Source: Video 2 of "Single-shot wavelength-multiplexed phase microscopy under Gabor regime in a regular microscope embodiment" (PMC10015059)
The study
The authors add laser illumination (450, 532 and 635 nm together) and a colour camera to an upright microscope with a 20X 0.46 NA objective, record slightly defocused in-line holograms in single shots, and test numerical ways of turning them into phase images.

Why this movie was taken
It tests the method on a moving sample, live unlabelled human sperm swimming freely in unprocessed semen in a 20 µm deep counting chamber. Full-field phase is shown as three reconstructions of the same recording: left, back-propagation of the blue hologram alone (AS; B); middle, iterative Gerchberg–Saxton with three colours (G-S; RGB); right, the same plus complex field filtration (G-S + CFF; RGB). Grey level is phase, 0 (white) to -2.5 rad (black). From the text and file order, this is the version with the mean frame subtracted to remove static cells and debris; the frames do not label this. Recorded at 90 frames per second for 4 s; printed clock 0.01 to 3.95 s. Scale bar 50 µm.

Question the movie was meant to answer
How do moving sperm and the background look in each of the three reconstructions?

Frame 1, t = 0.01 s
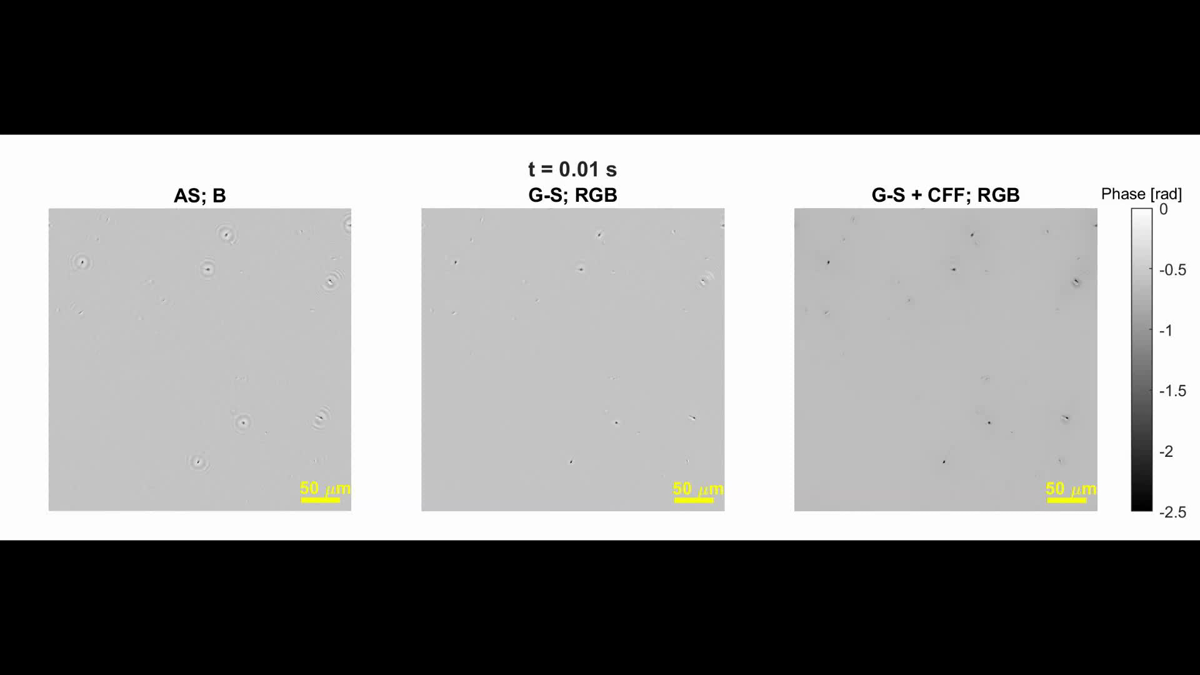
These are human sperm in whole semen, each built around a compact head that carries protamine-packed DNA under an acrosomal cap. Behind it lie a mitochondria-wrapped midpiece and a flagellum roughly 50 µm long. In sperm generally, dynein motors slide the axoneme's microtubule doublets in turn, and the resulting bending waves push the cell forward. The head usually wobbles from side to side and may roll as the tail beats. The 20 µm chamber leaves cells free to swim at different depths, and the recording tests whether each reconstruction can follow them without any label.

Seven clear heads, plus one at the field edge, are scattered across a field about 380 µm wide. They are only part of the population: the companion video, the same recording without mean subtraction, shows about 40 dark head-like objects here, most of them stationary. Subtraction has almost erased those, so this view favours cells that change position and cannot give the motile fraction. The free swimmers also have many more obstacles than this view suggests. Most of the fainter specks lie exactly on stationary heads, so they are subtraction remnants rather than tail segments or drifting particles.

The heads stand out because their dense contents delay light more than seminal plasma does, while the far thinner flagella are barely traceable. The rings around heads in the single-colour reconstruction are residual diffraction, not cell structure. One frame cannot show speed or direction.

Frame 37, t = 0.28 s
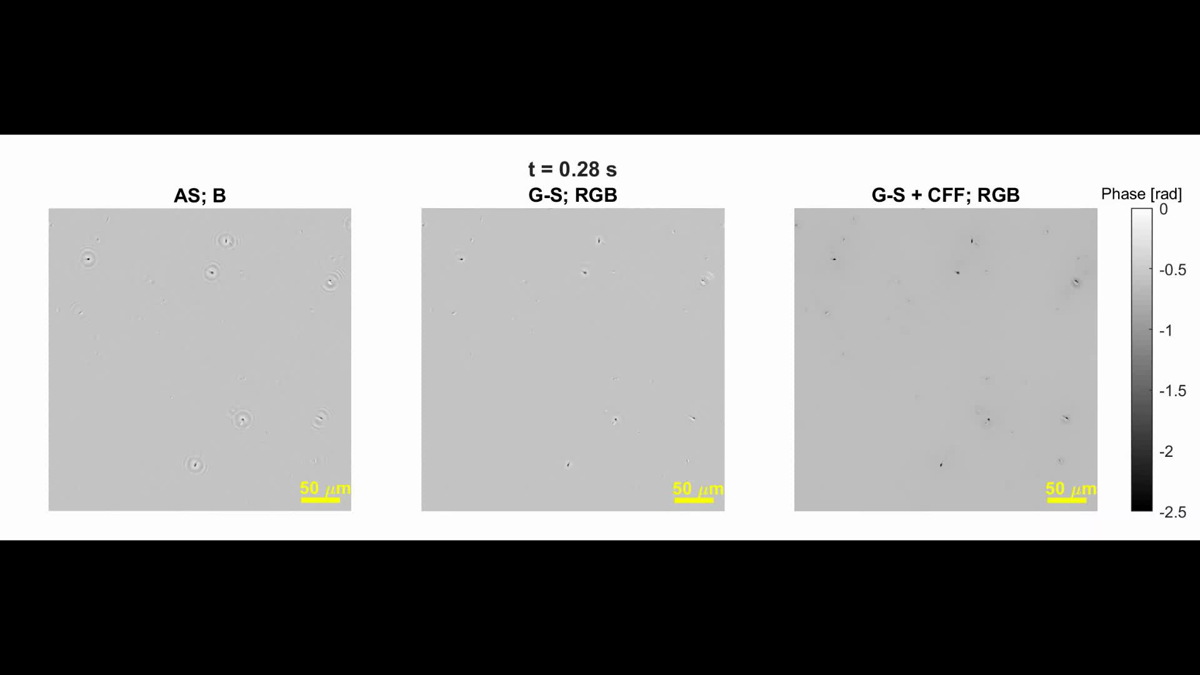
At least four sperm are swimming progressively, their tails turning ATP into forward thrust. Over 0.27 s the leftmost cell and the upper of the central pair each advance about 8 µm; the pair's lower member gains about 6 µm and the bottom cell about 5 µm. These net speeds of roughly 20–30 µm/s are plausible for human sperm in semen. Their headings differ, so no shared flow is carrying them. The lower central cell gains only about 4 µm, staying within a few micrometres of a stationary head that the unsubtracted companion video reveals beside it. The edge cell slips out of view between about 0.20 and 0.28 s; it is also gone from the companion video, so it has swum out rather than been subtracted away.

The swimmers' heads change tilt as they advance, most clearly in the leftmost cell. This fits each head recoiling, and perhaps rolling, against the flagellar beat, although the tail waves themselves cannot be followed.

The two heads near the right side make no measurable progress. I earlier suggested that mean subtraction favours cells that change position; these two show that visibility does not guarantee progression. In the companion video they hold nearly the same place and contrast, so nothing suggests that they twitch.

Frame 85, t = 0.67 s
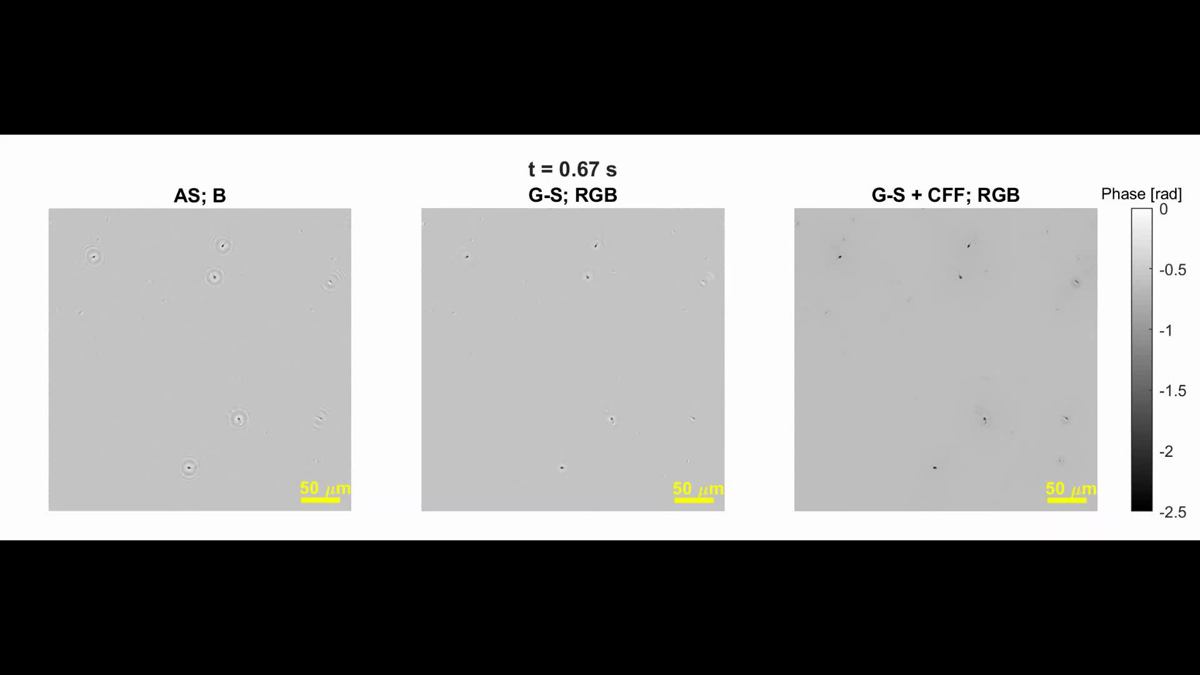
The five free swimmers keep beating forward on nearly the same headings, three of them more slowly: the leftmost cell and the central pair gain about 6–8 µm in 0.39 s (roughly 17–20 µm/s). The bottom cell holds its pace at about 22 µm/s, and the lower central cell gains only 4–5 µm. The drop need not mean weaker flagella. The upper cell of the central pair moves down the field and then slips slightly back, while its neighbour shifts sideways before advancing, as expected of heads swinging with each tail beat. My earlier 20–30 µm/s came from two time points and so may have caught part of that swing.

The leftmost head goes from elongated to nearly round and back to an oblique ellipse. Rolling of the flattened head, which changes the thickness facing the light, would explain this; moving through focus within the chamber could too. The lower central head fades strongly, then darkens again by 0.67 s. That fading comes as it crosses the stationary head next to it, which the companion video shows, so overlap after mean subtraction may explain it without any roll.

The two heads near the right side still go nowhere, which favours immotile or held cells over late starters.

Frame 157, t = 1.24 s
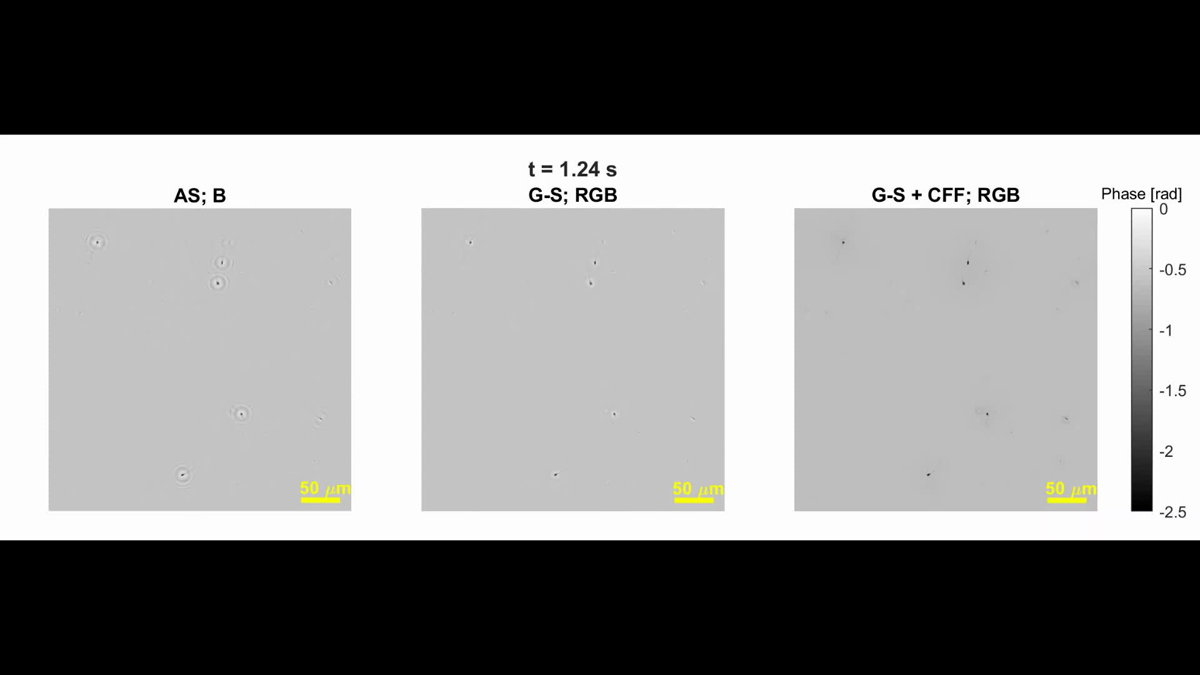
The sperm now separate into faster and slower swimmers. Over 0.57 s the leftmost cell gains about 19 µm and the upper cell of the central pair about 21 µm (roughly 33–37 µm/s). The bottom cell manages about 20 µm/s, the pair's lower member about 15 µm/s and the lower central cell about 13 µm/s. This recovery in the two fastest suggests their earlier slowdown was not lasting loss of flagellar power.

The upper cell of the pair, advancing more steadily than before, closes on its slower neighbour from about 40 to 26 µm. The speed difference alone explains this, with no need for attraction. Its head and the leftmost head both swing toward their direction of travel, and a short length of flagellum trails behind the leftmost head as it reaches a stationary cell and begins to cross it. Its rounder outline at 1.24 s may therefore come from overlap as well as wobble or rolling.

The two right-hand heads stay in place while their signals weaken, the upper one strongly. In the companion video without subtraction both keep nearly full contrast, so they are not fading, swimming away or dying: each is creeping slightly in place and now lies near its average position, where subtraction cancels it.

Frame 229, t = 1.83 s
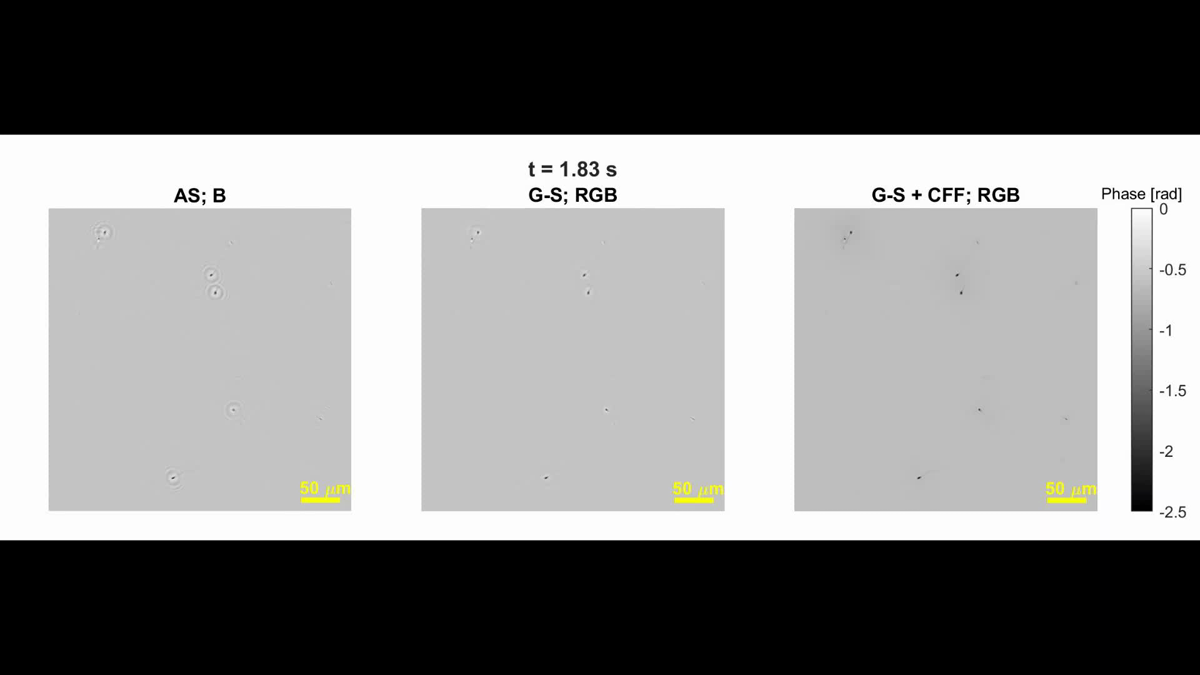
The sperm are steering as well as swimming. Over 0.59 s the upper cell of the central pair covers about 20 µm (roughly 35 µm/s), slowly at first and then faster, while its path bends to pass behind its neighbour. The gap shrinks only from about 26 to 23 µm, with no contact. Both heads change tilt, and the leading cell also veers slightly the same way. Uneven flagellar beating or head rolling could turn them. Hydrodynamic interaction is possible but untested here.

The leftmost cell turns too, gaining about 15 µm as it crosses a stationary head and swims on. That head, present in the same place throughout the companion video, is the dark speck left behind, so the speck is a separate cell and not a bend in the swimmer's flagellum. The swimmer is not held there, which suggests it passes over or under without sticking.

The neighbour, lower central and bottom cells each now manage about 19–21 µm/s, so my fast and slow groups look less distinct, perhaps reflecting fluctuations in beating.

The right-hand heads remain in place, the upper almost lost, as expected of heads creeping through their average positions under mean subtraction.

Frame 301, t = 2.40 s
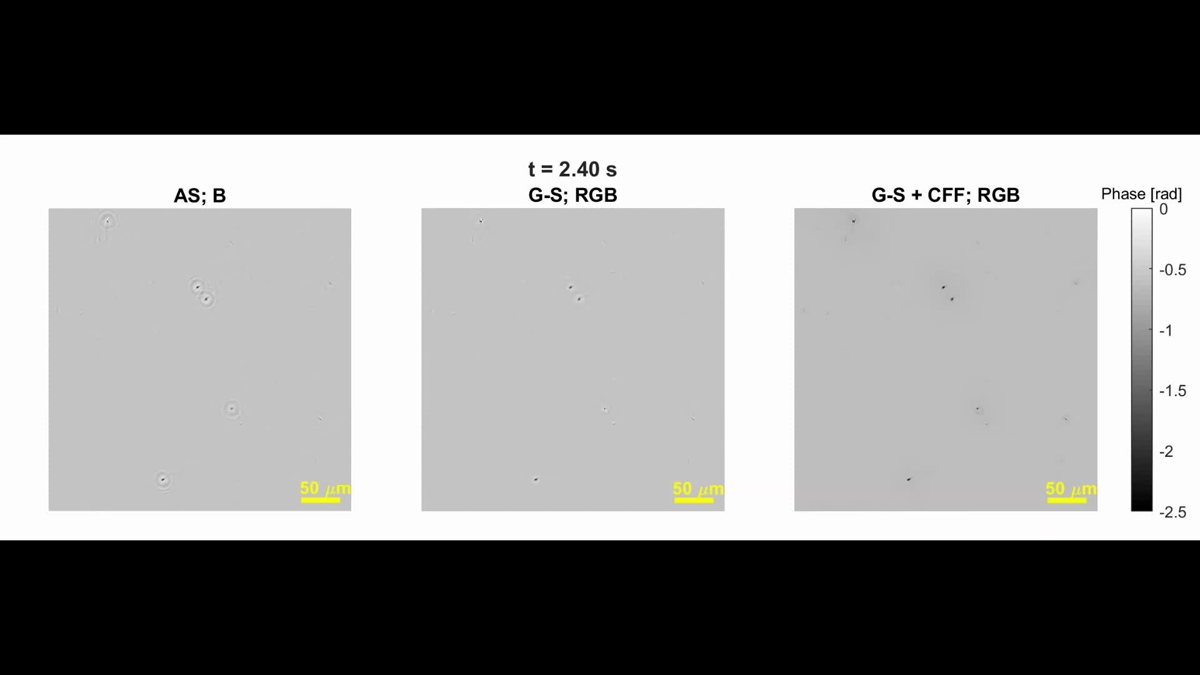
The swimmers now differ mainly in how far each beat carries them. The central pair keeps swimming on similar headings: the upper cell, on the inside of its neighbour's curve, covers about 23 µm (roughly 40 µm/s) and the neighbour about 14 µm. Their spacing holds near 20–23 µm, then closes to about 18 µm, still without contact. The leftmost cell steers from sideways to straight up the field, gaining about 15 µm, and at 2.40 s it overlaps a second stationary head that lies in its path. The bottom cell holds roughly 23 µm/s.

The lower central cell almost stalls, moving only 2–3 µm while its head fades, returns and fades again. Its flagellum may be beating without useful thrust, or it may be swimming partly in depth; rolling alone would explain the fading but not the stall. No stationary head lies under it now, so overlap does not explain this fading.

The stationary cell that the leftmost sperm crossed earlier fades with time and stays put as the swimmer leaves, which fits an immotile neighbour. The right-hand heads still make no progress.

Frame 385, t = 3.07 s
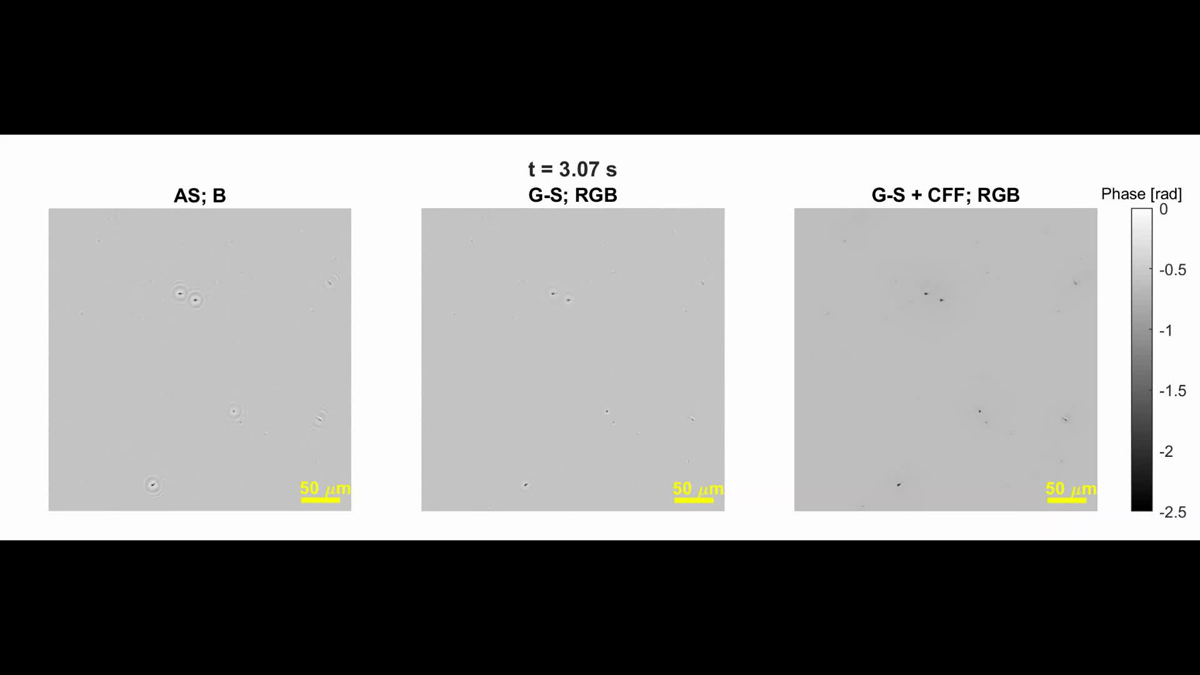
The leftmost sperm swims out of the field, covering about 22 µm to the edge in roughly 0.45 s (45–50 µm/s), its fastest run so far, though one quick step as it separates from the stationary head beneath it adds to this. The faint streak left inside the edge sits on that stationary head, which the companion video shows unchanged, so it is a subtraction remnant and need not be the swimmer's flagellum.

In the central pair, the upper cell draws ahead, gaining about 23 µm against its neighbour's 13 µm. Most of that lead builds before about 2.84 s; then the two keep a spacing near 21 µm. Unequal thrust explains this passing without contact, and the later matching speeds need not mean coupling.

The bottom cell holds about 21 µm/s. The lower central cell no longer advances: it slips about 4 µm back the way it came while its head fades and darkens again, so it has neither swum on nor drifted out of focus for good. A faint spot enters at the bottom edge near 2.83 s and moves about 5 µm inward, perhaps another swimmer out of focus. The lower right-hand head regains contrast in place; because its contrast hardly changes without subtraction, this fits slow creep away from its average position.

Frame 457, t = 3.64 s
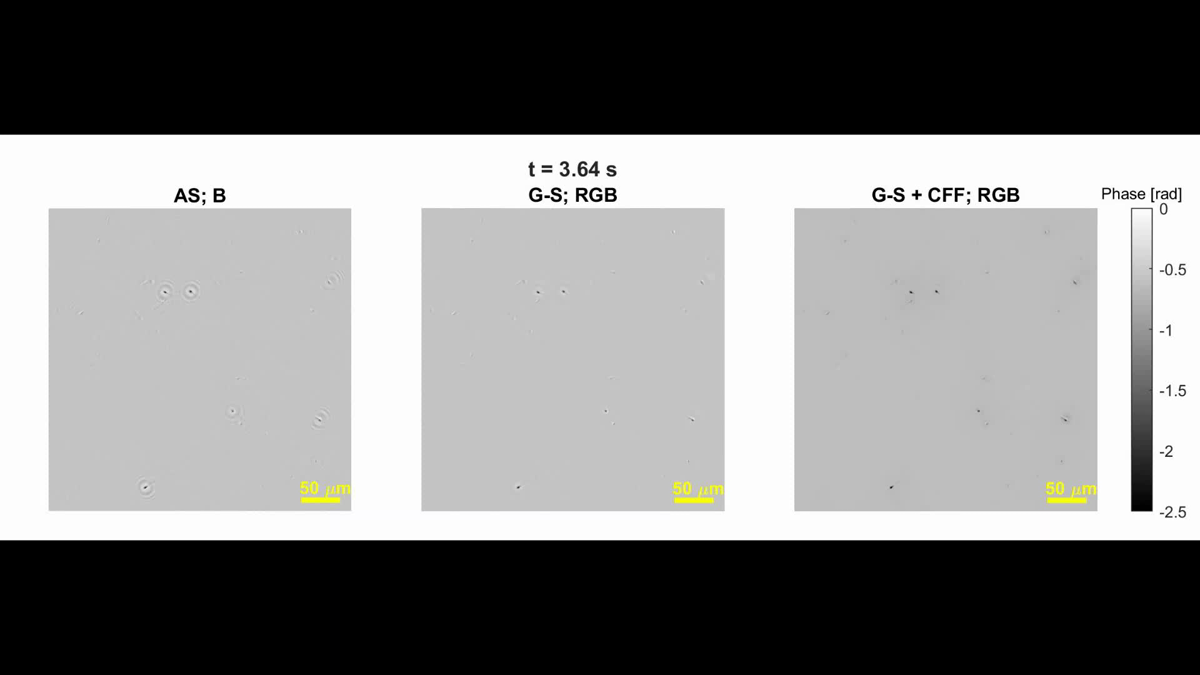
The central pair is splitting up because each sperm now steers its own course. Their spacing stays near 21–23 µm until about 3.36 s, then widens to about 32 µm. The leading cell swims almost straight sideways, covering about 19 µm, mostly in the second half, while its neighbour gains about 12 µm, mainly up the field, with slight side-to-side head swing. This separation argues against lasting attachment or coupling; differences in flagellar thrust and waveform asymmetry probably suffice.

The bottom cell continues at roughly 17 µm/s. The lower central head gains almost nothing while fading and returning, so it remains weakly progressive at best.

The right-hand heads stay put and regain contrast, and many stationary specks strengthen with them. The companion video explains both: without subtraction these heads keep nearly constant contrast, while the right-hand pair creep by 2–3 µm over the whole recording and most others by less than 1 µm, in differing directions. Each small displacement from its average position leaves more of the head uncancelled, so neither twitching nor revival is needed to explain the strengthening, and a shared drift is not seen.

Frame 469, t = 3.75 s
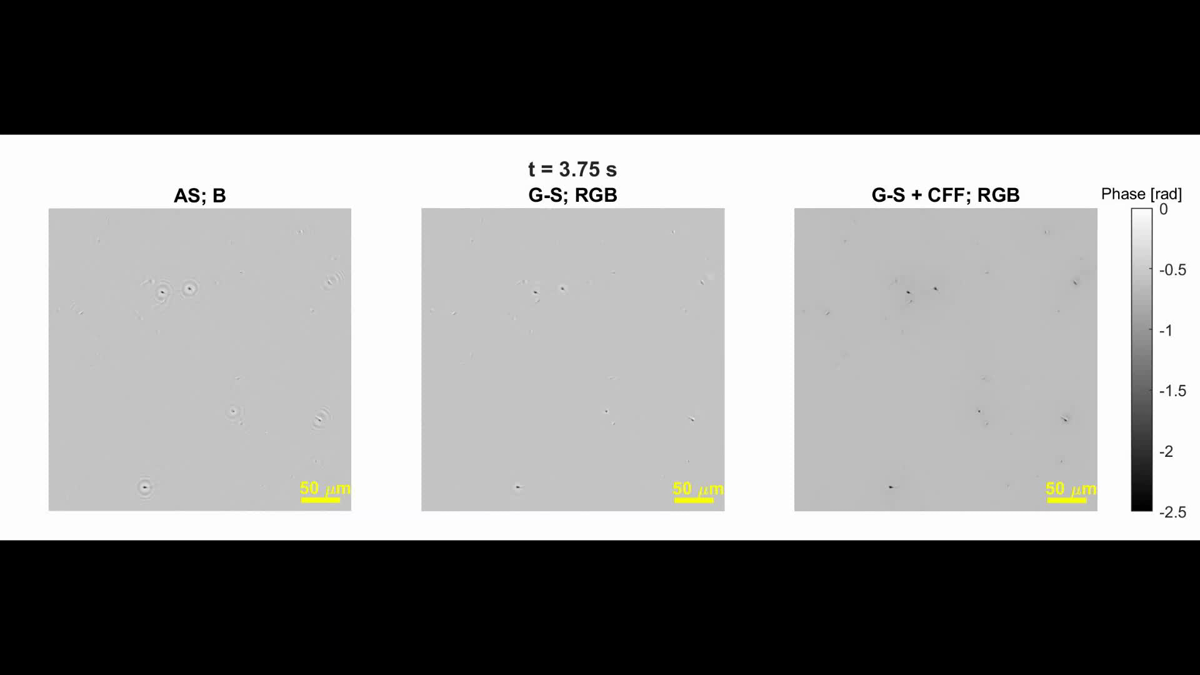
The central pair keeps diverging, each sperm driven along its own heading. Over only 0.11 s the leading cell gains about 3–4 µm sideways (roughly 30 µm/s). Its neighbour rises by a similar distance, nearly all before 3.71 s, then hardly moves. Their spacing grows slightly, from about 32 to 34 µm.

Both heads show the swing behind this uneven progress: each changes tilt by 3.71 s and has largely returned by 3.75 s. The flagellar beat probably levers the head back and forth, so the neighbour's jump may be partly recoil rather than thrust. Three time points cannot give a beat frequency.

The bottom head also turns, from oblique to nearly horizontal, with at most about 1 µm gained, too brief a pause to call slowing. The lower central and right-hand heads gain nothing measurable. A small speck beside the leading cell stays put as the head leaves, favouring debris or an immotile cell over part of its flagellum.

